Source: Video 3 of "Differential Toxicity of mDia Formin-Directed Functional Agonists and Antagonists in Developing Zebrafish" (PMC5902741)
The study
The authors put small molecules or peptides that inhibit or activate mDia formins (proteins that assemble actin filaments and stabilise microtubules) into the medium of zebrafish embryos 2 days after fertilisation, and examine their development, heart and circulation.

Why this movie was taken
It is one of a set comparing vascular flow in untreated, vehicle (DMSO) and SMIFH2-treated embryos over a range of doses. SMIFH2 is a formin FH2-domain inhibitor. Here a 48 hpf embryo was treated for 4 h with 0.1 µM SMIFH2, then imaged live under tricaine anaesthesia. Single greyscale transmitted-light view; no fluorescent marker is shown. The legend says it shows the cardinal vein near the urogenital opening and the yolk extension (legend and text differ on the exact position relative to the yolk extension). 150 frames over 10 s (printed clock 12:58:20 to 12:58:30), about 0.07 s apart. Scale bar 100 µm.

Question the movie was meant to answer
What is blood flow like in the vessels of this region after this treatment?

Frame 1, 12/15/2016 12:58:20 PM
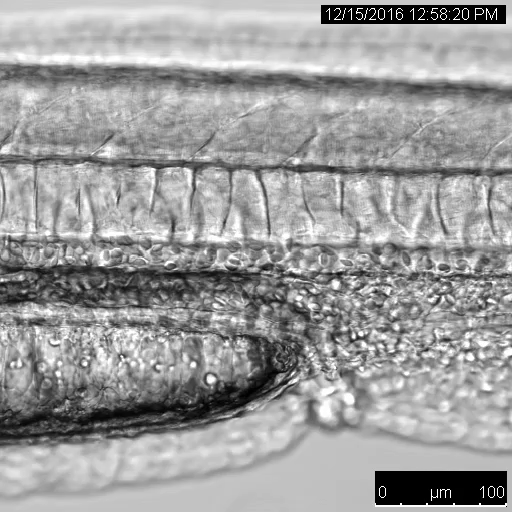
This is the trunk–tail junction of a 2-day zebrafish, where arterial outflow and venous return run side by side. Large vacuolated cells stiffen the notochord, their walls crossing it as thin partitions. The dorsal aorta lies directly beneath, with the axial vein below it; the yolk extension tapers to its end near the urogenital opening, so the head lies toward the yolk and the tail beyond it. Normally, each heartbeat pushes nucleated red cells tailward through the aorta, and blood returns headward through the caudal venous plexus and cardinal vein, usually more smoothly.

SMIFH2 targets the actin-assembling FH2 domain of formins. Impaired flow could therefore arise from weakened heart muscle, altered endothelium or stiffer blood cells, and flow alone cannot separate these; tricaine can also slow the heart.

At this moment the aorta has an open lumen filled with oval red cells, crowded above the yolk extension and more separable toward the tail. The vein is also cell-rich, but behind the yolk extension its channels are hard to distinguish from surrounding, possibly blood-forming, tissue. The tissue looks intact, without obvious haemorrhage. Crisp aortic cell outlines could mean slow flow, a pause between beats or merely a short exposure, so one frame cannot show whether blood is moving.

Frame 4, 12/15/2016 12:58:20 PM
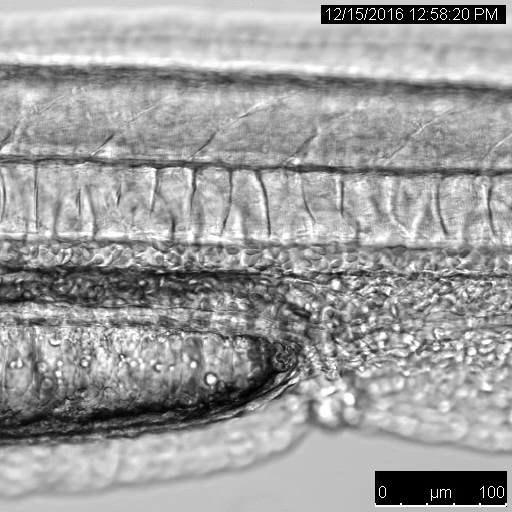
Blood is circulating through both the artery and the venous bed, in opposite directions. Over about 0.2 s the aorta's red cells are carried tailward while the notochord partitions and muscle boundaries hold still, so flow rather than movement of the embryo carries them. The stream advances roughly 15 µm in the first 0.07 s step and 10 µm in the last, so it slows from about 220 to 145 µm/s, as expected when the push from one heartbeat fades. The sharp aortic outlines noted earlier therefore reflect a short exposure, not stasis.

Cells in the axial vein above the yolk extension move headward at a little over 200 µm/s, and cells also change places in deeper channels behind it. Just beneath the caudal aorta, some of the granular tissue keeps its pattern, probably as stationary stroma or blood-forming cells between the venous channels.

A blurred, out-of-focus cell also lies over the notochord tailward of the yolk tip, probably in an intersegmental vessel. The heart is thus still driving perfusion after 0.1 µM SMIFH2.

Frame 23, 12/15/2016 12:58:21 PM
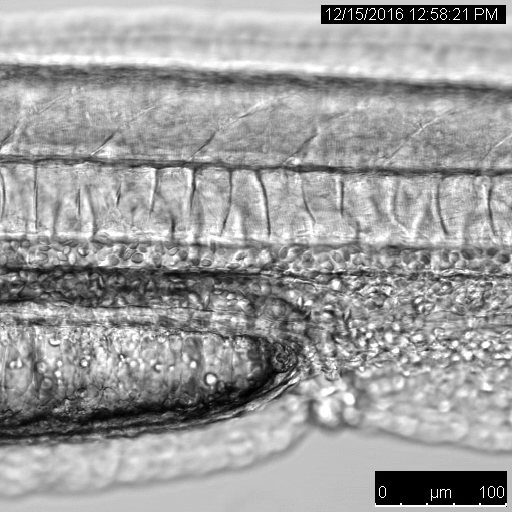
Each heartbeat is readable in the artery. Over just more than a second the aorta's red cells surge tailward twice, about 0.7 s apart, and between surges they slow to about 100–150 µm/s without stopping. The interval therefore spans about two beats, with forward flow kept up between them, as an elastic arterial tree would do.

Venous return behind the yolk extension now looks divided. A deep ventral channel carries densely packed cells headward, while a shallower path carries scattered cells or small groups the same way. Stationary strands lie between these paths, and the granular tissue under the aorta again keeps its pattern, including one bright rounded cell, supporting its identity as non-flowing tissue. This fits the branching venous plexus expected at this stage; uneven cell traffic probably reflects how blood divides among its channels, and does not by itself indicate drug damage.

Single red cells also climb dorsally across the notochord, one above the yolk extension and another tailward of its tip. They probably travel in intersegmental vessels fed by the aorta.

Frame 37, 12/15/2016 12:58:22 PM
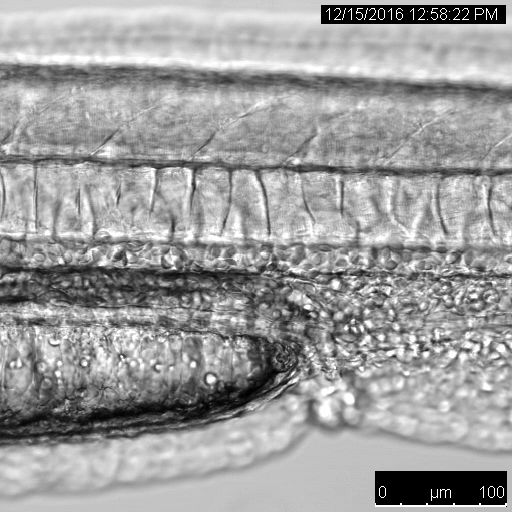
Perfusion is sustained through two more beats, and the route of venous return is now clearer. Behind the tip of the yolk extension, red cells repeatedly occupy an oblique path linking the dense ventral channel with the axial vein above the yolk. Cells along it regroup from moment to moment while the nearby strands stay fixed. Both the ventral and the shallow channel carry cells headward toward this path, so it is where caudal venous channels converge on the cardinal vein.

The aorta remains filled, and its cells run tailward in two further surges separated by slower flow. Some appear rounded and others narrow, as expected if flattened red cells pass at different orientations; they show no persistent clumps. Farther tailward beneath the aorta, rounded cells change within part of the granular zone, so that zone includes a shallow blood channel as well as the stationary tissue noted earlier.

In a segment well headward over the yolk, blurred cells descend one after another from the dorsal side toward the vein. This is probably a venous intersegmental vessel, so blood completes the loop through the trunk. I see no blockage or arrest after 0.1 µM SMIFH2.

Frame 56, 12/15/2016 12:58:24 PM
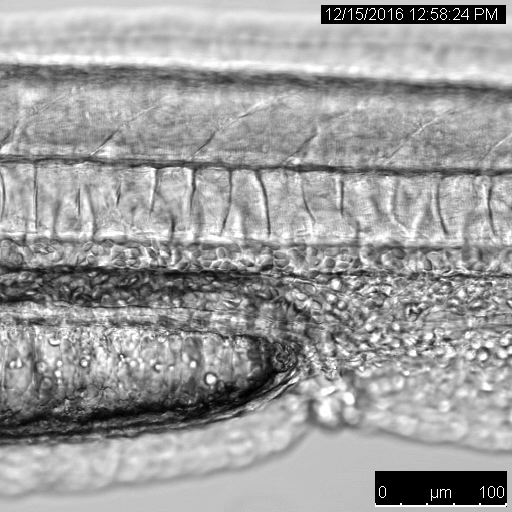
Blood keeps moving through the artery and the venous plexus for more than a second, with no arrest. In the aorta the cells run tailward, surging near the middle and again at the end, and slowing to about 90–130 µm/s between. Its walls keep nearly the same position, and the lumen stays open at about 20 µm with no obvious narrowing, though small pulsatile changes in diameter could escape notice.

Headward venous flow also quickens and slackens with the beat, but less, between roughly 150 and 280 µm/s, as expected once the pulse has been damped by the smaller vessels. The deep ventral channel goes from closely packed cells to more separable, rounded ones, while cells keep regrouping at its junction with the axial vein. This probably reflects uneven delivery of cells and changing cell orientation, rather than a blockage. The bright rounded cell beneath the aorta stays put, as a resident or attached cell would.

Farther headward, one sharply focused red cell climbs beside the dorsal trunk muscle, slowing and then speeding up again within about 0.8 s. It is probably in another intersegmental vessel.

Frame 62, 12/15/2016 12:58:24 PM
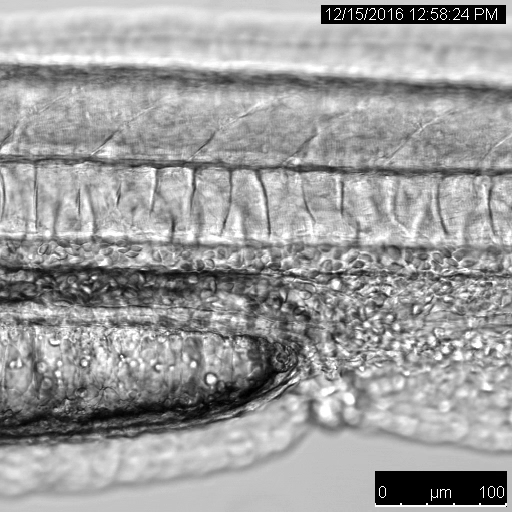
Aortic blood is decelerating through the later part of a heartbeat. Over these 0.4 s, somewhat more than half of one beat, its red cells keep moving tailward while their speed falls from nearly 400 to about 150 µm/s. As they slow, more of their arrangement is carried intact from one 0.07 s step to the next. Forward flow thus continues through diastole, with no standstill.

In the veins, red cells gather more densely where the ventral and shallow channels meet behind the yolk extension. Many now look narrow and obliquely tilted, probably because flattened cells turn and crowd as streams merge. The fixed strands and the bright cell beneath the aorta stay put, so this is moving blood rather than shifting tissue.

Normal-looking traffic does not prove that formins are dispensable here. In biochemical work SMIFH2 half-inhibits human formins only at about 10–20 µM (PMC9360399), so 0.1 µM may leave most mDia activity intact in blood cells, endothelium and heart.

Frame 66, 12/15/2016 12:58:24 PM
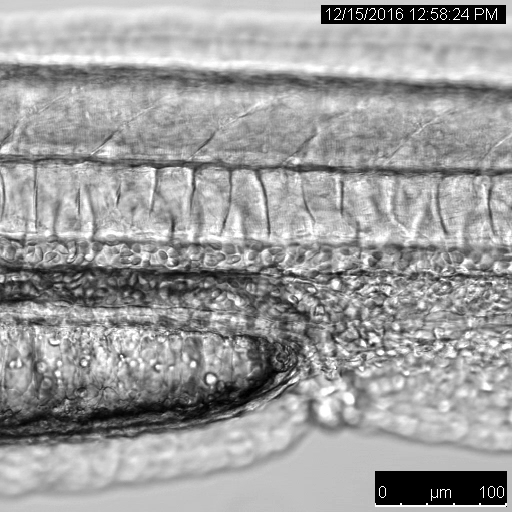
A new heartbeat drives the aorta through this roughly quarter-second, while red cells are shared unevenly among the venous branches. The aorta's cells are swept tailward faster than in the slow phase just before, so few can be matched from step to step; they stay packed across its width, with no visible wall collapse, so upstream supply has not failed.

The shallow channel behind the yolk extension carries a loose, tilted group of cells headward at first, then few distinct ones, while the deep ventral channel and the junction stay cell-rich. The thinned stretch is probably a plasma-rich gap. In other microvascular networks, red cells divide unequally at branch points, so a branch can briefly carry few cells without being blocked. Cells passing out of the focal plane could look similar.

The bright cell and granular tissue beneath the aorta stay fixed. This local variation therefore gives no evidence of SMIFH2 toxicity.

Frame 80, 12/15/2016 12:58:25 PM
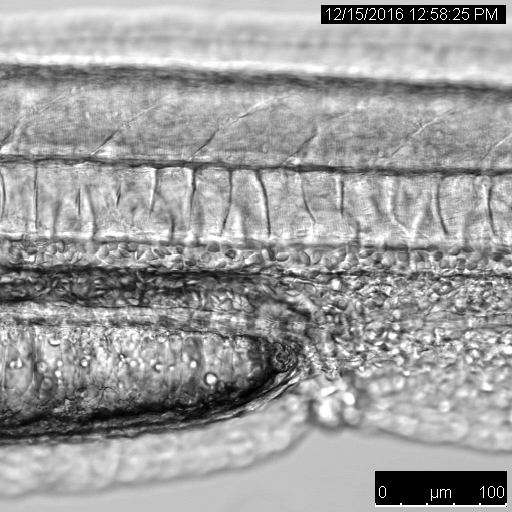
The thinned shallow venous branch refills while about one and a half more heartbeats pass through the aorta. Narrow, tilted red cells reappear along the branch behind the yolk extension, become sparse again, then partly return. Filled and empty stretches pass headward along it, which favours plasma-rich gaps over a blocked branch, although cells leaving the focal plane remain possible. The deep ventral channel meanwhile alternates between bright, rounded cells and more crowded, narrower ones. By the end, the entrance to the axial vein holds few distinct cells, while slender cells still fill the vein just headward of it, so the supply at the junction is uneven but not stopped.

The aorta's cells slow, surge tailward near the middle of the interval and slow again to about 100 µm/s by its end. Their spacing varies much less than in the shallow branch. At the base of the intersegmental vessel just tailward of the yolk tip, a single red cell has risen out of the aorta onto the notochord flank and advances only a few micrometres per beat. The bright cell beneath the aorta stays fixed. I see no lasting obstruction after 0.1 µM SMIFH2.

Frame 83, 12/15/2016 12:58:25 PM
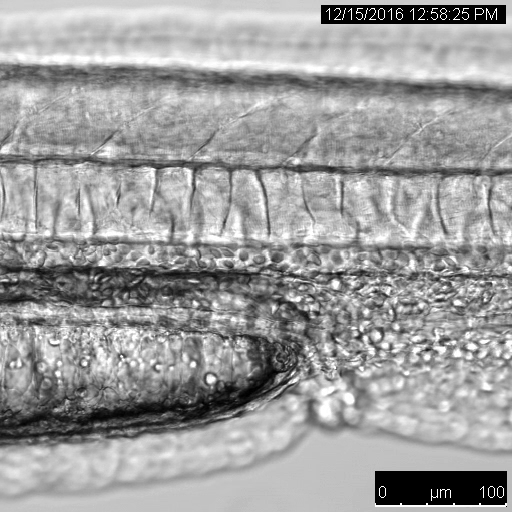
Venous blood is draining headward, as expected for return to the heart. A group of slender, tilted red cells lies in the axial vein just headward of the yolk tip, and the stream carrying it shifts about 35 µm headward over these 0.2 s, or roughly 150–180 µm/s. This is the slow part of the venous pulse. Similar slender cells farther headward, above the yolk extension, are probably its leading part or other groups. Behind it, the vein near the junction holds paler, rounder cells.

The deep ventral channel shifts to rounder cells, probably flattened red cells turning face-on, and stays well supplied. In the aorta a new surge begins: tailward flow is slowest, about 120 µm/s, at the start and several times faster by the end. The vein has not yet quickened, so its pulse lags the arterial one, probably because the wave must cross the smaller vessels first. The bright cell beneath the aorta stays fixed.

Artery and venous return thus remain perfused after 0.1 µM SMIFH2.

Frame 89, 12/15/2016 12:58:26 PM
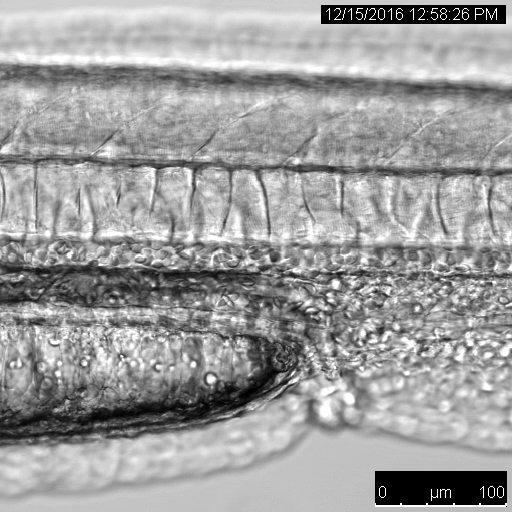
The aorta passes from the peak of a heartbeat into its slow phase over these 0.4 s. Its red cells run tailward fastest at the start, at roughly 500 µm/s, and fall to about 140 µm/s by the end without stopping. They look loosely spaced with some elongated profiles above the yolk extension at first, and more crowded across the lumen at the end. The difference is small, so it reflects local spacing and orientation rather than a failing and recovering supply.

The shallow venous channel carries cells in short bursts. A compact group appears beneath the tailward aorta around mid-interval, then gives way to only a few cells, while the ventral channel and junction stay cell-rich. This fits uneven red-cell sharing among plexus branches. The bright cell nearby remains fixed while traffic passes, so it is probably resident or attached.

In the axial vein, flow runs headward, and the slender group headward of the junction is replaced by fewer, rounder cells. Nothing here indicates a circulatory defect after 0.1 µM SMIFH2.

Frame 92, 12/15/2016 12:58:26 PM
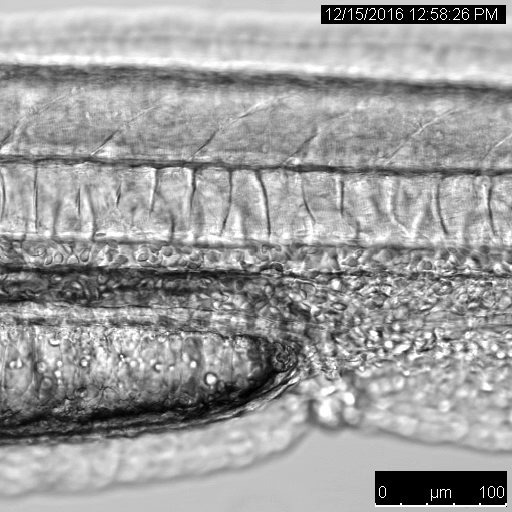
The venous junction is sending a fresh, cell-rich stream headward into the axial vein. Just headward of the yolk tip the vein held only a few distinct cells; within about 0.2 s, overlapping oval and tilted red cells fill it and extend back into the junction. The thinning there was therefore brief. This venous stream is near its slowest, about 145–180 µm/s.

The shallow channel contributes unevenly: a tilted group appears tailward partway through, and by the end distinct cells lie mainly nearer the junction. The ventral channel stays densely supplied.

The aorta meanwhile turns from slow diastolic flow, near 100 µm/s, into the surge of the next beat. Its cells go from crowded to somewhat more loosely spaced, with a small cell-poor stretch behind the yolk tip. Its walls hold their spacing, so this is probably plasma between cell groups rather than constriction. Flow remains sustained after 0.1 µM SMIFH2.

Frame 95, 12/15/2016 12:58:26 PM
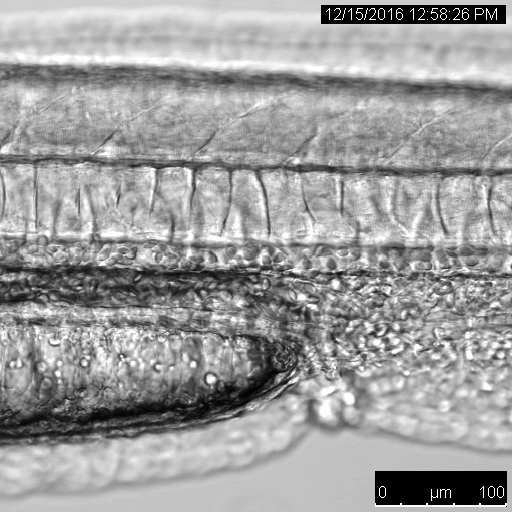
The aorta refills its cell-poor stretch within about 0.2 s as a heartbeat surge passes: rounded red cells now occupy the lumen behind the yolk tip, and loose clusters lie headward of it above the yolk extension. Upstream supply therefore continued, supporting a passing plasma gap. The clusters do not persist from one 0.07 s step to the next, as expected at the top of the beat, so they are probably transient groupings rather than adherent aggregates. Red cells behind the yolk tip go from partly elongated to mostly rounded outlines. Flow is fast here and only starting to slow, so this more likely reflects other cells arriving or flattened cells turning than sluggish blood.

The axial vein now quickens in turn, to about 220–300 µm/s headward. Just headward of the junction, slender, tilted cells replace many of the larger oval profiles, so the fresh stream keeps moving through. The ventral channel ends with rounded cells gathered near the junction, while the shallow channel shows few distinct cells midway. The bright cell and nearby strands stay fixed.

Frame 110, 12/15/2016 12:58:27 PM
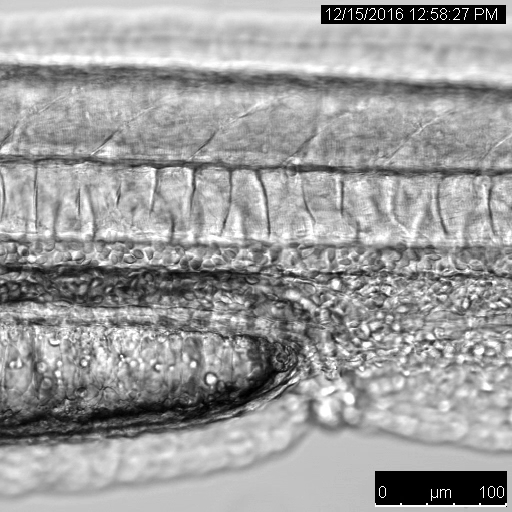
A single red cell is climbing a finer branch, an intersegmental vessel beside the notochord just tailward of the yolk tip. It waits about halfway up the notochord flank, then advances some 25 µm dorsally in about 0.3 s as a heartbeat surge passes through the aorta, and nearly halts at the notochord's dorsal edge. The partitions beside it stay fixed. Its dorsal, pulse-driven steps are expected in a vessel fed by the aorta, and at well under 100 µm/s even in its step it moves far more slowly than the main streams. A blurred cell in the next segment tailward climbs without such a halt, so neighbouring branches are not equally perfused.

The aorta passes slow flow, a surge near mid-interval and slow flow again, with red cells crowded across its lumen above the yolk extension. The shallow venous channel is sparse, then carries more cells, and bright, elongated cells enter the junction at the end. The ventral channel keeps exchanging its cells. Flow after 0.1 µM SMIFH2 thus remains sustained.

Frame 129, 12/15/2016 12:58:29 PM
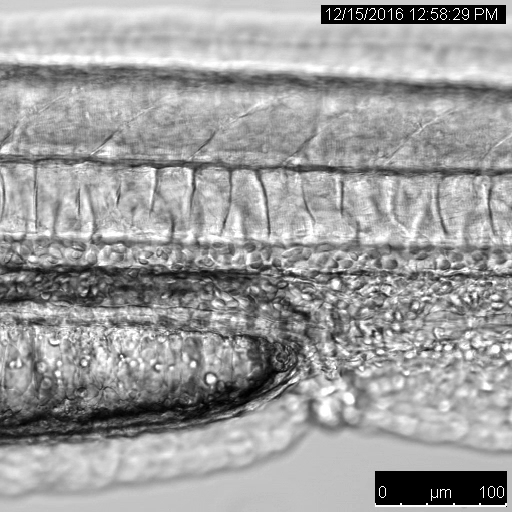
The red cell in the intersegmental vessel has not left: it passes the notochord's dorsal edge and enters the dorsal trunk beside the neural tube, where it looks darker against the tissue. It advances about one step per heartbeat, moves up again near mid-interval, and slips back a few micrometres before the interval ends. Such stop-and-go motion suggests a narrow or barely perfused branch where driving pressure falls off between beats. In the next segment tailward, another cell crosses a similar height in about 0.6 s, near 90 µm/s, so perfusion differs strongly between neighbouring vessels.

The aorta passes two more beats and ends with rounded cells spaced more openly behind the yolk tip. Its lumen stays open, so cell spacing and orientation are varying rather than vessel calibre.

The shallow venous channel carries its richest traffic about a quarter-second into the interval and holds it for half a second, then receives another compact group of tilted cells near the end. Larger oval cells fill the axial vein just headward of the junction. The ventral channel remains supplied, and the bright cell beneath the aorta stays put. Perfusion thus continues after 0.1 µM SMIFH2.

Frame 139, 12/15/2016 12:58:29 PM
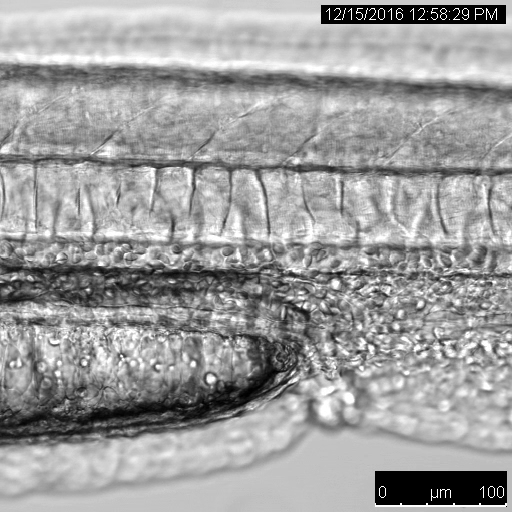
Red cells keep turning as they travel, and they cross both circulations throughout this half-second, tailward in the aorta and headward in the veins. In the caudal aorta, rounded profiles briefly give way to a row of narrow, upright ones, then to a looser mix with overlapping cells behind the yolk tip and upright cells farther tailward. The row does not persist, so it is probably flattened cells passing edge-on rather than an adherent stack.

In the axial vein, smaller, slender profiles replace the large ovals just headward of the junction, while the ventral channel stays cell-rich. In the intersegmental vessel just tailward of the yolk tip, the single red cell steps up once more with the beat and then slips back slightly. The bright cell beneath the aorta remains fixed.

This variety is also relevant to the drug. In non-mammalian vertebrates, red cells are flattened ovals with a marginal band of microtubules (PMC5919432), and mDia can stabilise microtubules. Smooth oval and narrow outlines here suggest no gross shape defect after 0.1 µM SMIFH2, although subtle stiffening would not show.

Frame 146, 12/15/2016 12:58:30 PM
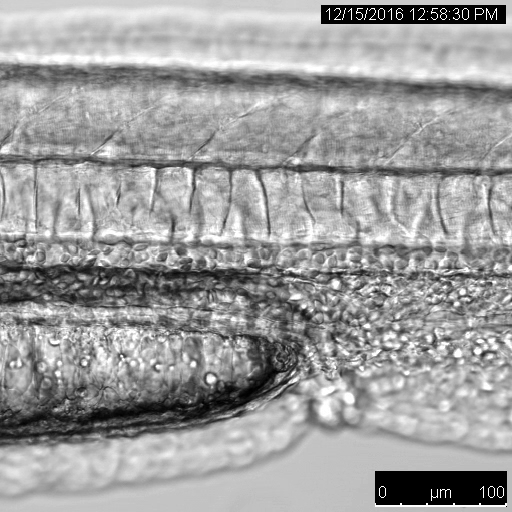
Blood is still reaching both beds as the ten-second record nears its end. Over this half-second the aorta surges tailward and then slows to about 100 µm/s, its cells going from overlapping and unevenly spaced behind the yolk tip to rounded and crowded across its lumen, while its walls keep their spacing. There is no standstill.

The shallow venous channel is sparse at first, then a tailward group of cells enters and stays in view for about 0.2 s while its members rearrange. Cells cross the visible length of this channel headward in about a third of a second at its usual speed, close to 200 µm/s, so this is an ordinary passage rather than slowed or trapped blood. Cells in the ventral channel shift from bright, narrow outlines to rounder ones, and rounded cells gather at the junction. The single red cell in the intersegmental vessel takes another step dorsally, about 15 µm, with the surge, then slips back slightly as the aorta slows.

At this dose there is no visible arrest, lasting blockage or vessel collapse, although formin inhibition itself is not measured.

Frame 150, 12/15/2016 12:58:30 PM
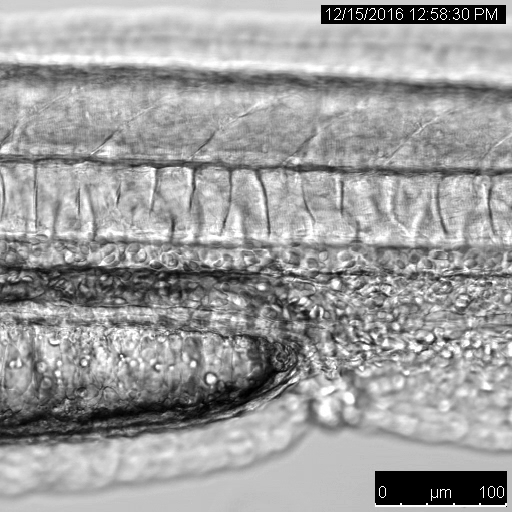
Blood is still being driven through both circulations as the record ends, so perfusion persists throughout the ten seconds. This last quarter-second catches the start of one more heartbeat: the aorta turns from about 100 µm/s into a fast tailward surge. Its red cells go from crowded across the lumen to looser, overlapping clusters of rounded cells above the yolk extension and more separate cells tailward. The walls keep their spacing, again suggesting uneven red-cell spacing rather than vessel narrowing.

At the venous junction, bright, narrow, upright cells appear by the end, while rounder profiles replace many slender ones in the axial vein, which still drains headward. The shallow channel first shows few distinct cells, then a loose cluster midway, then a compact group farther tailward, as its intermittent traffic continues. The single red cell in the intersegmental vessel is still there, now well up beside the neural tube.

The record therefore shows sustained, pulsatile arterial and venous flow after 0.1 µM SMIFH2. It cannot say whether that reflects weak formin inhibition or little short-term need for formins.

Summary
In this 2-day embryo, blood runs tailward through the dorsal aorta beneath the notochord and returns headward through the caudal venous plexus into the cardinal vein above the yolk extension. Throughout 12:58:20 to 12:58:30, aortic flow pulsed regularly at about 93 beats per minute, from roughly 120 µm/s between beats to about 500 µm/s at the peak, never stopping or reversing. Venous flow pulsed more gently, mostly between 160 and 260 µm/s, slightly after the artery. The aorta stayed open, about 20 µm wide, and its red-cell filling varied little.

Behind the yolk tip, a deep cell-rich channel and a shallower, intermittently sparse one both drained headward and met at the cardinal vein. Intersegmental vessels also carried blood: some passed cells one after another, up in one segment and down in another, while in others a single cell crept up beat by beat.

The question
After 4 h in 0.1 µM SMIFH2, the aorta, axial veins and several intersegmental vessels stay perfused, with no arrest, lasting blockage or vessel collapse. The other movies of the set put this in context. Beat rate and median aortic speed here (93 per minute, about 220 µm/s) lie between the untreated (88, about 210) and DMSO (95, about 255) embryos, and the 1 µM embryo still pulses at about 94 per minute. At 5 µM blood only creeps at about 25 µm/s, and at 10 µM it is nearly stalled. So 0.1 µM causes no clear slowing. With one embryo per dose, a small effect cannot be excluded, and formin inhibition was not measured. The rate is low for this age (137 per minute at 48 h without drug, PMC13262856), but the controls share it, so imaging conditions such as tricaine or temperature are the likelier cause. SMIFH2 half-inhibits human formins at about 10–20 µM (PMC9360399), so continued flow does not show that formins are dispensable.

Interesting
1. A single red cell enters the intersegmental vessel just tailward of the yolk tip at about :24 and is still climbing beside the neural tube at :30, stepping up with each heartbeat and slipping back slightly between. In the next segment tailward, about eight cells climb past in ten seconds, at near 90 µm/s. Neighbouring branches thus differ greatly in perfusion; an unfinished or narrow lumen is a guess. Confidence in the motion is high; endothelial and red-cell reporters would show the lumen and compare doses.

2. The shallow venous branch alternates between sparse and cell-rich, in bands that travel headward, while the deep channel stays supplied. Red cells probably divide unequally at branch points. Confidence is moderate, because cells could leave focus; fast volumetric imaging with a plasma tracer would separate plasma gaps from focus loss.

3. A bright rounded cell beneath the caudal aorta stays fixed from :20 to :30. It could be a blood stem or progenitor cell, a macrophage or a stromal cell. Its immobility is clear, its identity a guess; cd41, mpeg1 and endothelial reporters, followed for hours, could identify it and show whether SMIFH2 affects its migration.

